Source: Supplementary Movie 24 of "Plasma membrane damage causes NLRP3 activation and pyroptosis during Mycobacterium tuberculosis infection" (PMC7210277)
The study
The authors use live imaging of human macrophages to study how Mycobacterium tuberculosis and other triggers affect host membranes, the NLRP3 inflammasome and cell death.

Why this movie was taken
It is a comparison without bacteria. THP-1 cells (human monocytic line, differentiated into macrophages with PMA) are stimulated with LPS and imiquimod, a small-molecule NLRP3 trigger. The cells express three reporters: mNeonGreen-ALG-2 (green), a calcium-binding protein recruited to sites of plasma membrane damage; Gal3-mScarlet (magenta), galectin-3, which binds sugars exposed when phagosomes or lysosomes rupture; and ASC-mIRFP670 (grey), an inflammasome adaptor that gathers into a bright speck when an inflammasome assembles. Confocal time-lapse; three panels side by side show the same field, left to right green, magenta, grey. The printed clock runs from 0.0 to 17.5 min over 36 frames, about 30 s apart; whether zero is the moment imiquimod was added is not stated. Scale bar 10 µm.

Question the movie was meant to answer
Does the distribution of each of the three reporters change during this treatment and, if so, when and where?

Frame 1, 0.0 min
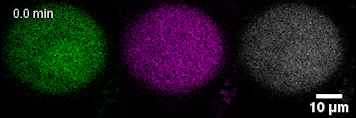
This THP-1 macrophage is intact and at rest by all three reporters, with no sign yet of an assembled inflammasome or of damaged membrane. LPS primes such cells through TLR4 and NF-κB, raising NLRP3 and pro-IL-1β. Imiquimod then triggers NLRP3, in other work by disturbing mitochondrial respiration and without needing potassium efflux (PMC9098388). Active NLRP3 nucleates ASC into a single speck, where caspase-1 is activated and cleaves gasdermin D, whose pores perforate the plasma membrane. Calcium entering through such wounds binds ALG-2, which gathers at the damage and helps recruit ESCRT repair machinery.

Here ASC is diffuse with no speck, so the adaptor is still soluble; it is about a fifth stronger in a broad central to lower region than in the cytoplasm above. Galectin-3 is also diffuse and nearly even; its fine grain looks like detector noise rather than puncta, so lysosomal sugars appear to remain hidden from the cytosol. ALG-2 fills the cell without a rim or patches at the surface; it is about a third stronger in the same central to lower region, which may be the nucleus or simply thicker cytoplasm.

Because no bacterium is present to injure phagosomes or the surface, the experiment can ask whether NLRP3 activation involves lysosomal rupture, and whether surface damage comes before or after the speck.

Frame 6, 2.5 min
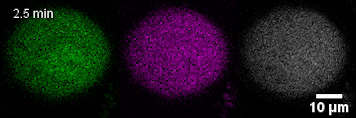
The macrophage stays in its pre-assembly state for these 2.5 minutes: no reporter has moved to a new place. ASC remains spread through the cell without a speck. Speck formation, once nucleated, is known from other work to be nearly all-or-none and to drain the soluble pool within minutes, so the undiminished diffuse signal suggests that this step has not begun. Upstream NLRP3 activation could already be under way, but none of these reporters would show it.

Galectin-3 forms no lasting puncta; its grains differ from one time point to the next, which supports the earlier reading of noise and gives no sign of lysosomal rupture. ALG-2 gathers nowhere at the surface, so there is no detectable calcium-driven response to a wound. Its stronger central to lower region persists, with a weaker match in ASC and hardly any in galectin-3. Thicker cytoplasm should strengthen all three alike, so enrichment in a compartment, probably the nucleus, fits better.

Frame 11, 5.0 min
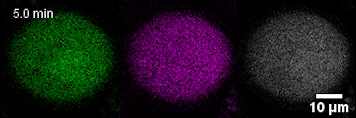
The macrophage has still neither assembled an inflammasome nor shown membrane damage: all three reporters keep their distribution through 5.0 min. ASC stays dispersed, with no speck and no loss of the soluble pool. If imiquimod is already acting, the cell is probably still in the steps upstream of ASC, such as mitochondrial disturbance and NLRP3 activation, which these reporters do not reveal.

Galectin-3 gathers into no lasting puncta, so lysosomes show no detectable rupture, and ALG-2 forms no patch at the cell edge that would mark a calcium-admitting wound. The intact-looking outline also gives no hint of the swelling that often follows gasdermin D pores.

ALG-2 and, more weakly, ASC remain enriched in the central to lower region at the same ratios as at the start, so this is a standing distribution and not a response. ASC is nuclear in resting macrophages in other work (PMC2887861), which fits a nuclear reading, but without a nuclear marker the compartment stays unresolved.

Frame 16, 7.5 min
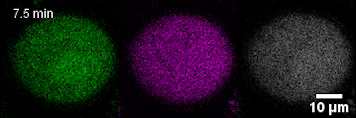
The macrophage remains in its pre-assembly state at 7.5 min, with no detectable change in any reporter's distribution. ASC is still dispersed without a speck or loss of the soluble pool, so any response to imiquimod has probably not reached large-scale ASC polymerisation, although oligomers too small to resolve could already exist. Such a lag would fit a process that must cross a nucleation threshold, but the unknown time of drug addition means it cannot be measured here.

Galectin-3 grains do not persist in place from one time point to the next, so there is no sign of ruptured lysosomes. ALG-2 forms no patch at the surface, and the cell neither swells nor loses its diffuse reporters, which argues against a large membrane breach.

The weak ASC enrichment persists where ALG-2 is stronger, while galectin-3 stays nearly even, so a shared compartment, probably the nucleus, remains the better explanation.

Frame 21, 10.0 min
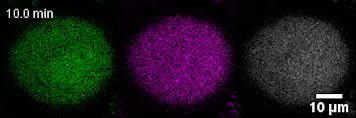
The macrophage again shows no detectable change: through 10.0 min it has neither formed an ASC speck nor recruited a damage reporter. ASC remains dispersed at much the same level. A speck outside the optical section could be missed, but it should still drain the soluble pool, so that pool's persistence argues against a hidden one.

Galectin-3's brightest grains each last for a single time point. Galectin-3 bound to the exposed sugars of a ruptured lysosome usually stays for minutes, so these grains are probably noise, though very small or brief leaks would escape detection. ALG-2 keeps its central to lower enrichment, probably nuclear, and gathers nowhere at the surface. Without a calcium-driven repair response or loss of diffuse reporters, there is no sign that gasdermin D pores have opened.

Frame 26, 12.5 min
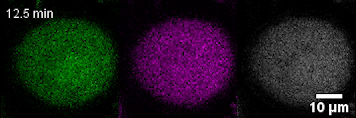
The macrophage still holds all three reporters in their starting distributions at 12.5 min, so neither inflammasome assembly nor membrane damage has become detectable. ASC stays dispersed, without a speck or a fall in the diffuse signal, so any NLRP3 activation has probably not yet nucleated large-scale ASC polymerisation. A long quiet period would not be surprising, because in other work macrophages given NLRP3 triggers form specks asynchronously, often only after tens of minutes.

Galectin-3's bright grains, including those near the cell edge, do not persist from one time point to the next, so they still do not indicate ruptured lysosomes. ALG-2 keeps its probable nuclear enrichment and forms no patch at the surface. The cell also neither swells nor loses its soluble reporters, so there is no sign of a large plasma membrane breach, although small or quickly repaired wounds could go unseen.

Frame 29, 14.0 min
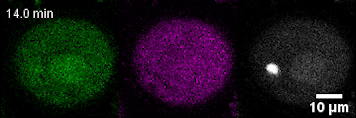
The macrophage has now assembled its inflammasome, and ALG-2 responds beside it. No ASC speck exists at 12.5 min; a small one appears in the cytoplasm at 13.0, is much larger by 13.5 and grows little more by 14.0, though its signal saturates. The cytoplasm empties of ASC first, while the rounded ALG-2-rich region keeps more, strengthening the nuclear reading; ASC there probably has to leave through nuclear pores before joining.

At 13.5 min ALG-2 jumps by roughly two thirds in a broad patch centred on the speck, with a weaker patch at the speck-facing side of the probable nucleus. Galectin-3 there is unchanged, so this is not thicker cytoplasm, and the patch mostly fades by 14.0 while the speck stays bright, so it is not ASC signal leaking across. ALG-2 binds membranes when calcium rises, so a brief local calcium rise is likely. Its source is not shown: it could enter through first gasdermin pores above or below the plane, or come from internal stores.

By 14.0 min galectin-3 and cytoplasmic ALG-2 have dimmed across the cell by about 15-20%, before the outline changes. Leakage through gasdermin pores is possible, since these pass proteins of GFP and tdTomato size in other macrophages (PMC5682879), but dilution or a change in cell height would look alike. Galectin-3 forms no puncta, so assembly needed no detectable lysosomal rupture.

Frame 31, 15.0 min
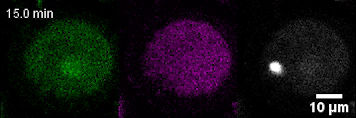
The dense body of the macrophage contracts, starting by 14.5 min, about a minute and a half after the speck appeared. By 15.0 it has lost about a fifth of its area, mostly on the speck side and along the lower edge, where the margin draws in by 3-5 µm while the opposite edge barely moves. The speck hardly shifts, so the retreating margin leaves it at the edge of the body. Caspase-1 activity probably drives this through gasdermin D pores or cytoskeletal changes, but loss of adhesion could contribute.

The vacated area is not empty: a pale zone of ALG-2 and galectin-3 surrounds the body and reaches a few micrometres beyond the original outline. This could be plasma membrane ballooning around dilute cytosol, as in pyroptotic swelling, or a thin sheet left by the retracting body; no membrane marker decides.

Galectin-3 in the body is now about a fifth dimmer than at 13.5 min, although contraction alone should concentrate it, so soluble protein is probably being lost or diluted. Part of ASC's further fall may have the same cause and not be capture by the speck.

The probable nuclear region shrinks from about 11-12 to 7-8 µm, in ALG-2 and in the remaining ASC alike and about the same centre, which fits nuclear condensation. ALG-2 forms no distinct surface patch and galectin-3 no lasting puncta.

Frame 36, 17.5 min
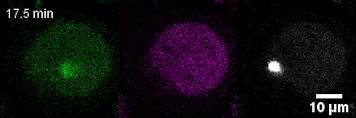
The macrophage's dense body keeps contracting, but slowly: it loses about another tenth of its area as its margins draw in by only about 1-2 µm, mainly on the speck side. The pale surrounding zone persists, still reaching a few micrometres beyond the original outline, so a ballooned, diluted envelope around the shrunken body remains possible; no sudden rupture is seen. The ASC speck stays put at similar size, and the central ASC enrichment is lost by about 17 min, as the remaining nuclear pool joins the speck or leaks away.

ALG-2 narrows into a compact focus about 6 µm across, roughly 13 µm from the speck. Its brightness stays near or slightly above that of the former ALG-2-rich region while ALG-2 elsewhere falls, and it shares its centre with the ASC enrichment until that fades at about 16.5 min. This favours a condensing nucleus that holds back ALG-2 over a newly recruited cytoplasmic structure. In the same study's nigericin-treated cell, two rounded regions that kept ASC after speck formation shrank into paired ALG-2 foci in the same way. Calcium-dependent binding to perinuclear membranes remains possible, since ALG-2 binds Sec31A at ER exit sites in other cells (PMC5037681).

Galectin-3 continues to dim without forming puncta, ending about 30% below its starting level. It held steady for the first 13.5 min, which argues against bleaching; leakage or dilution fits better. ALG-2 forms no distinct surface patch, and lysosomes show no detectable rupture.

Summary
Imiquimod activates primed NLRP3 in other work, and active NLRP3 nucleates ASC into a speck that activates caspase-1. For about 12.5 minutes this macrophage stays in a pre-assembly state: all three reporters are diffuse, with ALG-2 and, more weakly, ASC enriched in a rounded region that is probably the nucleus. A small ASC speck appears in the cytoplasm at 13.0 min, is much brighter by 13.5 and grows little more by 14.0, draining the soluble adaptor first from the cytoplasm and later from the probable nucleus. This is the behaviour of a threshold switch. At 13.5 min ALG-2 briefly gathers around the speck. By 14.0 galectin-3 and cytoplasmic ALG-2 begin to dim across the cell, and from 14.5 the dense cell body contracts, losing about 30% of its area by 17.5, inside a pale zone that reaches slightly beyond the original outline. The ALG-2-rich region shrinks to a compact focus, probably a condensing nucleus. These steps fit pyroptosis driven by caspase-1 and gasdermin D, but neither was measured. No sudden rupture is seen.

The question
The movie answers clearly for ASC and for the order of events. ASC changes from dispersed at 12.5 min to one cytoplasmic speck at 13.0, with depletion evident by 13.5. ALG-2 changes after the speck: a patch around it at 13.5, up by roughly two thirds and mostly gone by 14.0, then a slow shrinking of its nuclear-like enrichment to about 6 µm by 17.5. No distinct ALG-2 patch appears at the cell edge, though a surface response above or below the plane cannot be excluded. Galectin-3 forms no lasting puncta before, during or after assembly, so no lysosomal rupture is detectable; it only dims, by about 30%, after the speck. Inflammasome assembly therefore preceded any detected damage response. One cell in one noisy optical plane cannot exclude small or brief wounds, and the delay after imiquimod addition is unknown.

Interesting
First, ALG-2 gathers around the speck for a single time point, within about half a minute of the speck's appearance, while galectin-3 there is unchanged. A local calcium rise is the likely cause, either through the first gasdermin pores or from stores. I am confident it happens, unsure of its source. A calcium sensor, calcium-free medium, gasdermin D loss and a calcium-binding ALG-2 mutant would test it.

Second, galectin-3 and ALG-2 dim together about a minute after the speck, having been steady for 13.5 min. In the same study's nigericin-treated cell a similar drop occurs about 1.5 min after the speck while a neighbouring cell stays constant, so leakage or dilution is more likely than bleaching. A pore-permeant dye would date the first pores.

Third, the dense body contracts while a pale zone forms around it. It could be a ballooned membrane holding dilute cytosol, which would make this swelling and contraction at once, or a thin sheet left behind. I am fairly sure the zone is there, unsure what bounds it; a membrane marker and volume imaging would tell.

Fourth, ASC persists longer in the probable nucleus than in the cytoplasm, suggesting that nuclear exit limits late speck growth, and the same region then condenses. I am moderately sure; a nuclear marker and photoactivatable ASC, with export blocked, would test it.

